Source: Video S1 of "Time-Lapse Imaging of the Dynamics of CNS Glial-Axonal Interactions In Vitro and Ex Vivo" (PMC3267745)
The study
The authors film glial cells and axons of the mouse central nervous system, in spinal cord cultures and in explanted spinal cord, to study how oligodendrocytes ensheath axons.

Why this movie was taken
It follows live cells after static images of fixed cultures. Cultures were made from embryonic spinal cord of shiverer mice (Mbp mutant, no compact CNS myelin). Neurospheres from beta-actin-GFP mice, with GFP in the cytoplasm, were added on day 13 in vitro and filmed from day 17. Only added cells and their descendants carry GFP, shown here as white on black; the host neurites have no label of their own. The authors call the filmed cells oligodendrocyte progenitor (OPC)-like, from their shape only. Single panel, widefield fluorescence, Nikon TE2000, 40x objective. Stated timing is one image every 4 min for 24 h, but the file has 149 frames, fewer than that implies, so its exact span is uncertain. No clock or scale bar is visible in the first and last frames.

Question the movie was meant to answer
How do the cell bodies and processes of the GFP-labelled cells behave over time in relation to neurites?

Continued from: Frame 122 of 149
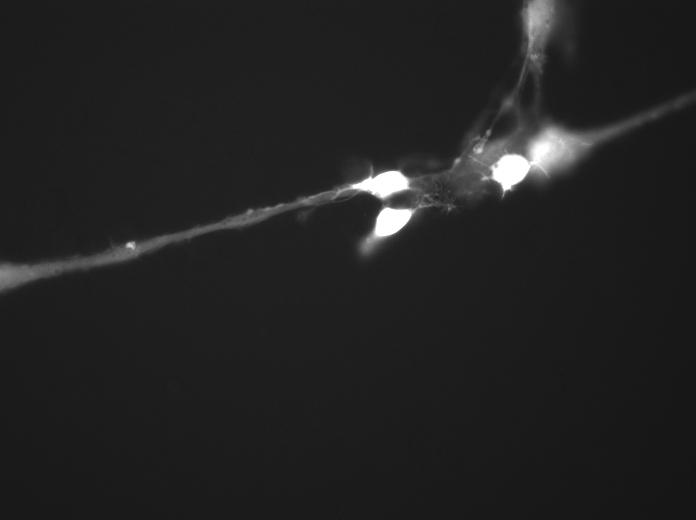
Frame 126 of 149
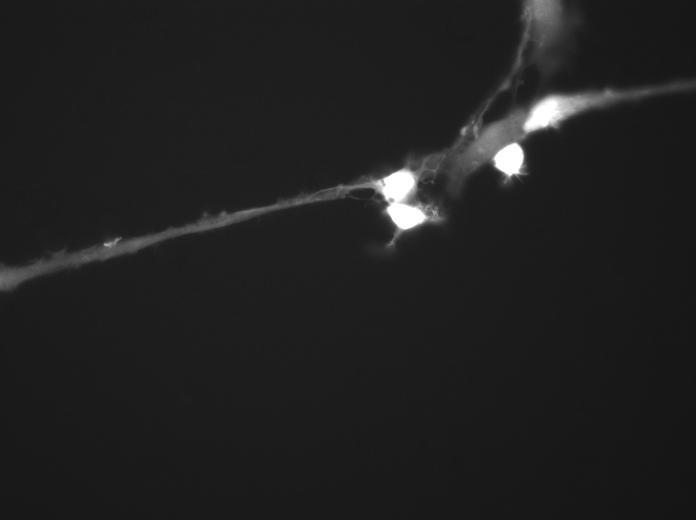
The fourth cell, the soma that earlier formed a blurred clump beyond the upper cluster, comes back into sharper focus as a spindle along the outgoing strand. It and the third cell again share one outline briefly and then separate. Both bodies were visible beforehand, so this is contact or overlap instead of division, though saturation hides any exchange. The strand swings away while the third cell, rounded with spikes on its far side, follows only partly, probably because its hold on the bundle is weak.

The presumed spindle cell withdraws its blurred outward process to a thin, forked remnant and tapers toward the upper cluster, where a spiky tip folds into a frilly mesh. Its soma gains under half a body length against the drift. The rounder cell's pointed front toward the lower cluster proves transient: it knobs, then collapses into thin looped strands as the soma rounds and presses against its neighbour. The mesh behind it opens into sparse loops, probably as rear contacts remodel. The detached knob creeps farther toward the lower cluster and changes shape, still either a fragment or a process tip.

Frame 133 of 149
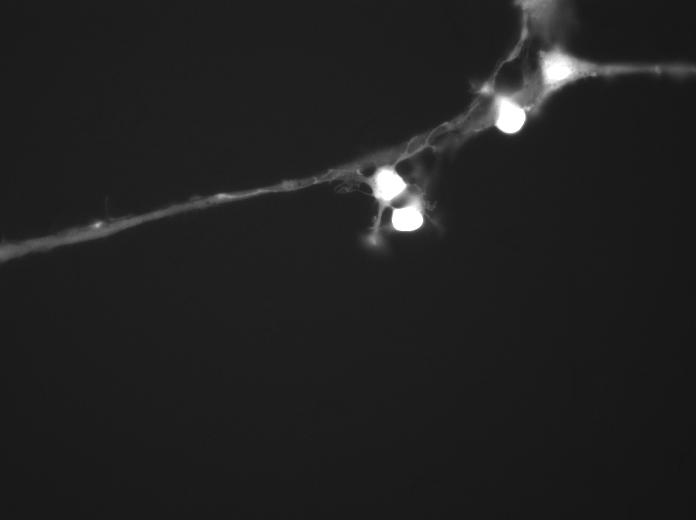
The pair of OPC-like cells probes free space without travelling, while the third cell tries one route, gives it up and reverses. The third cell first gathers its spikes into a foot, then stretches along the upper cluster toward the pair, against the tissue's swing. It then rounds up and spikes again before jumping late the other way, across the cluster, with a frilled process reaching the strand on the far side. That last step exceeds the tissue movement, so it is probably active traction from a new grip, although the net shift over the interval roughly matches the tissue.

The presumed spindle cell puts out two arms away from the bundle, which blur and shrink without moving its soma. A thick process then reaches back toward the bundle but soon thins. The outward, blurred foot now appears to arise from the rounder cell, so its ownership is uncertain. Threads suspend the rounder soma as the bundle lifts above it.

The fourth cell shortens from spindle to triangular, probably adjusting to pulls from several strands.

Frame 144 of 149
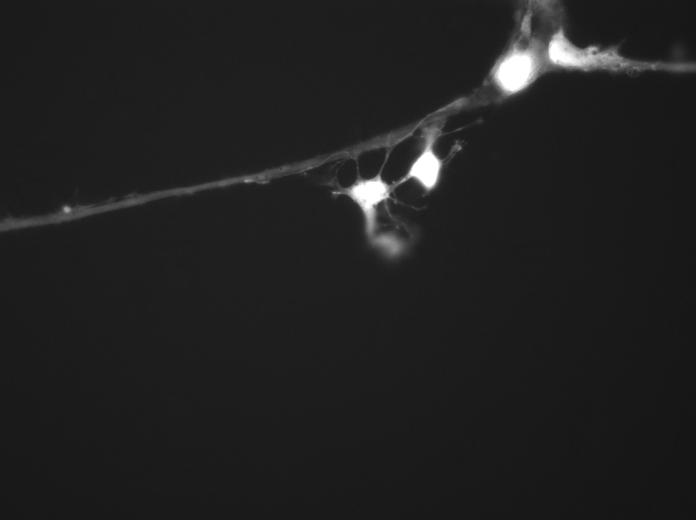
The two OPC-like cells part after brief overlaps, and the presumed spindle cell climbs back toward the bundle. Its soma slides up beside its neighbour, elongates behind a process reaching the bundle, then pulls toward it, gaining over a body length. This exceeds the bundle's lift and fits tip-first traction. It now lies clearly nearer the upper cluster than the rounder cell, so the exchange of places begun beneath the bundle is complete. Thin processes reaching into free space move little of the soma, probably for lack of a grip. The overlaps hide the boundary, so identities remain probable; both somata were visible beforehand, arguing against a division.

The rounder cell becomes multipolar, suspended by arching threads as the bundle lifts. The blurred outward foot now clearly traces to its soma on a thickening stalk, resolving the ownership I left uncertain. A strand still spans the two cells.

The third cell reverses yet again, moving toward the pair and flashing a fan-shaped side process, then withdrawing it and moving into the upper cluster's junction. The fourth cell stretches along the outgoing strand with a spiky edge, probably repolarizing. The cells still explore; no stable ensheathment is visible.

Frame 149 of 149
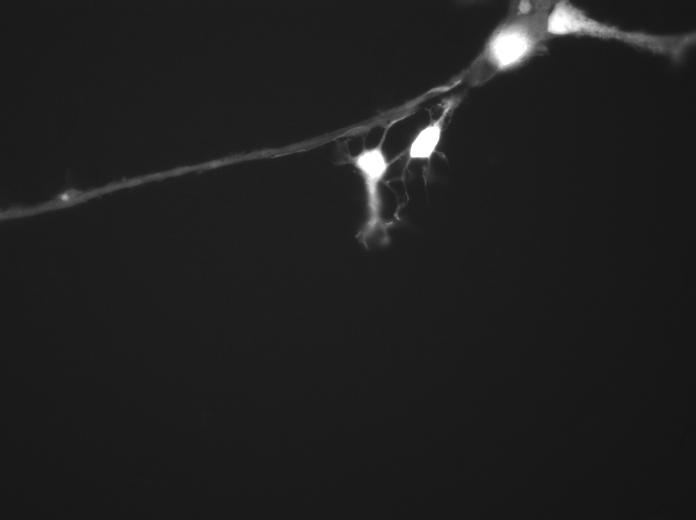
The two OPC-like cells end the movie still tethered beneath the bundle, remodelling their processes while their somata are mostly carried along. Both bodies shift by about as much as the bundle and upper cluster lift, so little of this is active migration. The presumed spindle cell replaces its broad front and side branches with one thin process, rises slightly ahead of the tissue, then loses that gain; the process ends in a frilled tip near the cluster's base while new spikes sprout behind the soma. Its grip probably does not yet bear enough traction to pull the soma on.

The rounder cell's outward foot spreads sideways, narrows, and comes into focus as a frilled, growth-cone-like tip with no visible partner. A bright process lengthens along the bundle near the cluster; its owner is unclear. The third cell stays at the junction, and the fourth tapers along the outgoing strand.

Over the whole movie, these cells repeatedly extend processes, advance in steps and reverse along the presumed neurite bundle, tolerating apparent contact; the anchoring and pulling that probably drive the steps are inferred from shape. No lasting wrap is visible, although unlabelled neurites and widefield blur could hide early ensheathment.

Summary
OPC-like cells migrate along a presumed neurite bundle in steps, with processes reaching out and somata following; gripping and actomyosin traction are probable but were not measured. At 4 min per frame the movie would span about 10 h, but it may be a thinned version of the stated 24 h, so the times below are nominal.

Two cells first travel together toward the lower cluster, then reverse and apparently pass each other (frames 1–28, about 0–1.8 h). They next move toward the upper cluster, meeting and parting repeatedly (28–68, to 4.5 h). The rounder cell turns onto a side strand there, becomes suspended by thin threads, then returns to the tract (68–103, to 6.8 h), while the spindle cell shuttles back and forth. The spindle cell then slides beneath the rounder one and hangs level with it (103–122, to 8.1 h), and by frame 144 probably lies beyond it; both end tethered beneath the bundle, remodelling their processes. A third cell enters from frame 41, approaches the upper cluster, vacillates and reaches its junction. A fourth, often out of focus, stays near the outgoing strand. No division or lasting ensheathment was visible.

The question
The movie answers the question partly. It clearly shows somata that move in steps, pause and reverse along the tract, and processes that extend, branch, fold and retract much more often. Frames 28–40, 68–73 and 79–84 best show a process advancing before the soma; frames 90–109 show repeated reversals. Processes also probe free space, usually moving the soma little (133–149). Loops and veils beside the tract opened or vanished (73–79, 90–98), favouring exploration over wrapping. The relation to neurites remains inferred: they are unlabelled, the bundle may include GFP-positive processes, and saturation and widefield blur hide contacts, early ensheathment and some cell identities.

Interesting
First, the two cells repeatedly meet and apparently pass each other (12–28, 109–144), whereas OPC processes repel each other on contact in the CNS in vivo (reviewed in PMC4181976). Repulsion may be weak on a shared bundle, or depend on cell stage. Overlap of the outlines is certain; membrane contact is likely and the passing probable. Two-colour cells in confocal, followed by NG2 and PDGFRA staining, would test contact, identity and stage.

Second, processes and somata are often uncoupled: processes extend without moving the soma (52–57, 133–149), and a branched tip holds its place while the soma slides away from it (75–79). A tip may need firm adhesion before traction can begin, and opposing grips may compete. I am confident of the uncoupling, less of its cause. Adhesion and actin reporters, local laser cutting of processes, and myosin inhibition would test it.

Third, the bundle bows, swings and lifts, carrying cells with it (45–68, 79, 126–149). In frames 45–68 the lower end swings while the upper cluster stays nearly still, so the bundle itself deforms; the later lift of both ends could include stage drift. Cells or neurites may tension the bundle, or the clusters may move it. Labelled neurites, fixed reference marks and laser cuts of the bundle or cell tethers would separate these sources and correct the migration measurements.

